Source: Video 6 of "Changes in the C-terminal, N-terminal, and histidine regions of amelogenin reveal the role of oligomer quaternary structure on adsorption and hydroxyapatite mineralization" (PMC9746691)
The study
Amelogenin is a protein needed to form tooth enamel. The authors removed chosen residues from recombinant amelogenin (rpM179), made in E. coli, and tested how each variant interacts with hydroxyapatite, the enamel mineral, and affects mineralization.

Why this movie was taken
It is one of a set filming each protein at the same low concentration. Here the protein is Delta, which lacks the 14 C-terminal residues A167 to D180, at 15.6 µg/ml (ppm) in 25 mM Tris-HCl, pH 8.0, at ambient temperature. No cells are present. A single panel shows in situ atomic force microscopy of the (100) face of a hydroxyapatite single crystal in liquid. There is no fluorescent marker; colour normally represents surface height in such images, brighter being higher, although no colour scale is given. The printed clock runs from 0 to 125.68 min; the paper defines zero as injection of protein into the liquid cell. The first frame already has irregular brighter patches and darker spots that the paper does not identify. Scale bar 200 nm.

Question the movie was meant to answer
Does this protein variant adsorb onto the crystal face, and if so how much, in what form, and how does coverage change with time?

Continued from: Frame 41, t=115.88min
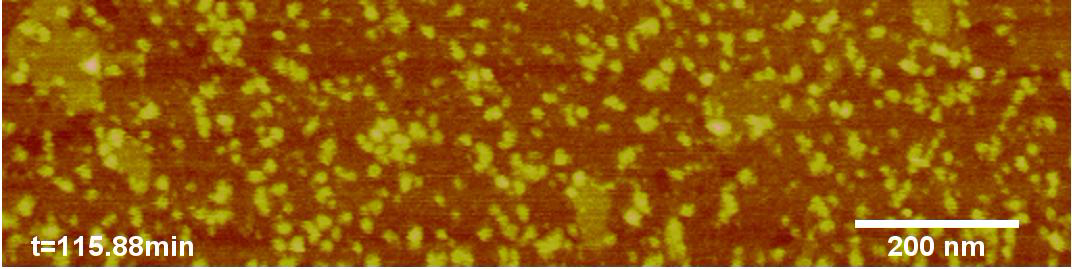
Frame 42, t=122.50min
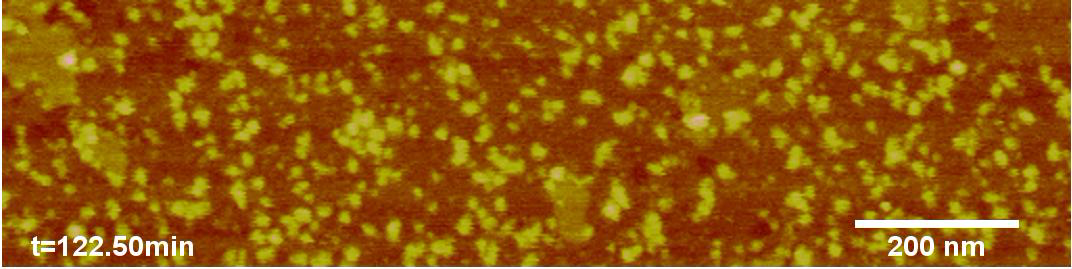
Delta's layer is near steady, with local changes that look like minor loss or contact variation, with no net growth. After the shared drift, most particles reappear in place, and the tall assemblies on the largest island and on the elongated island's neighbour remain prominent.

Around the lobed island, two small particles at its edge and one on the terrace just beyond become fainter, the last also more drawn out. Weakly held oligomers may be leaving or flattening, although the island's own assemblies also look lower and less separate, so poorer tip contact there could explain both. Nearby, the column of particles that ran together at 102.33 min is now clearly split in two, so gap filling by captured oligomers was probably not its cause.

The corner particle on the elongated island has its peak again. Its rises and falls in place now look more like contact variation or a deformable top than capture and release. Bare terrace and mineral islands persist, so after two hours Delta still forms scattered clusters, not a film.

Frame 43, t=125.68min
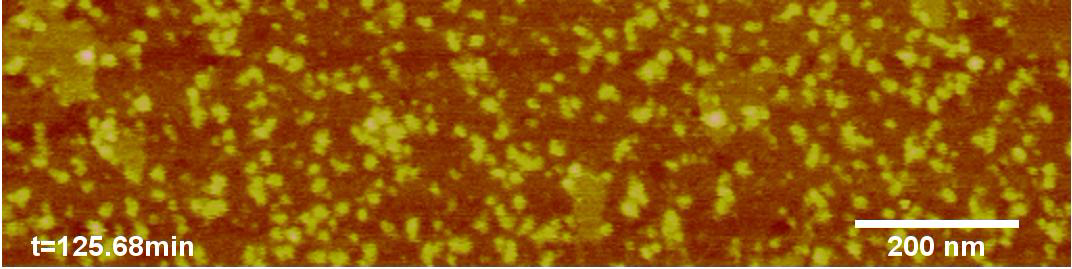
Delta's layer ends the movie close to steady. After the shared drift, nearly every particle reappears in place, and the tall assemblies on the largest island, on the elongated island's neighbour and beyond the lobed island remain, so bound protein shows little net release or surface diffusion. In the pair beside the elongated island, the lower member's peak is less pronounced, within its earlier swings, while the corner particle on that island barely changes. The crescent-shaped particle nearby looks thinner, the bean's waist is clearer, and the faint row by the pit resolves into more separate units. Particles across the face are no narrower than in the last scan, so a sharper tip is not evident; local contact variation or minor loss could explain these shapes.

Over two hours, Delta thus adsorbed without its C-terminal tail, mostly as small, probably oligomeric particles plus occasional larger aggregates, with clearer gains early and slow exchange later. Bare terrace and mineral islands persist, so it formed no film. Without a rinse or the full-length protein alongside, this movie cannot show whether the tail strengthens binding.

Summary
Delta, amelogenin without its C-terminal tail, adsorbed onto hydroxyapatite as separate particles. At 0 min the crystal face was mostly bare, with raised islands and pits that are probably mineral relief. Faint specks appeared by about 2 min, and small particles, probably oligomers, then accumulated across the terrace. Gains were fastest in the first hour, continued slowly to about 90 min and then nearly stopped, with bare terrace still between clusters at 125.68 min.

Occasional tall assemblies appeared within one scan, on bare terrace by 4.87 min and between 26.37 and 32.03 min, on the largest island by 48.37 min, on terrace by 63.18 and 96.37 min, and on the lobed island by 74.58 min, which favours aggregates landing whole. The one on the largest island stayed tall, the lobed-island one rose and fell in place, one seen beside the largest island at 86.53 min lost its height by 96.37 min, and the two early terrace ones became slowly lower without leaving. Most particles kept their places relative to the islands, implying firm attachment, probably through many weak contacts. Hydrophobic contacts may join neighbouring oligomers. The islands kept their height steps above the terrace, so no mineral growth or dissolution was evident, though finer outlines became harder to trace under the protein.

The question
Yes, Delta adsorbs. Comparing 0 with 57.62 min shows this clearly, and the gradual accumulation ties most of the new relief to protein rather than existing mineral. It binds as scattered small particles and clusters with a few tall aggregates, never a continuous film. Away from the islands, distinct terrace particles number roughly 530 per µm² at 15 to 21 min, 980 at 54 to 60 min and 1,160 at 86 to 91 min, with little change afterwards. Between 54 to 60 min and the end, new particles on the same terrace clearly outnumber lost ones. Apparent particle width grows from about 11 to nearly 20 nm, partly in field-wide jumps that point to a blunter tip. Particles therefore seem to cover about a quarter to a third of the final terrace, an overestimate of true contact.

The movie answers adsorption, form and trend clearly, but amount only partly. Without heights, protein mass is unknown. In the companion movie of the full-length protein at the same concentration, particle density after about an hour is similar, so losing the tail does not obviously abolish or greatly reduce particle number. One crystal each cannot measure the tail's contribution to strength.

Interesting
1. Particle number stalls while terrace remains bare. In the companion movie at 125 µg/ml, Delta covers the face far more densely within minutes, so the bare terrace here is probably not unable to bind. Depleted free protein, or balance between binding and release at low concentration, fits better than exhausted sites. The near-plateau is fairly certain, its cause is not. Injecting fresh Delta, then rinsing with buffer, would help separate these.

2. Particles crowd onto the small island midway between the lobed and elongated islands, whereas much of the largest and elongated islands' tops stays sparse. Exposed edges or different surface charge might favour binding. Confidence is moderate for the pattern and low for the cause, because island height may hide small particles. Height-corrected counts on islands, edges and terrace, repeated on other crystals, would test it.

3. Tall assemblies do not share one fate. Two that landed on bare terrace, not only those resting on protein, lost height over tens of minutes while staying in place, so weak protein-on-protein contacts cannot be the whole explanation. In other work, amelogenin nanospheres are reported to come apart into thinner layers or monomers on apatite (PMC4109566); similar spreading or shedding is possible here. Confidence is low, since tip forces could do the same. Varying imaging force, pausing scanning, and tracking labelled protein by fluorescence would distinguish loss, flattening and disturbance.

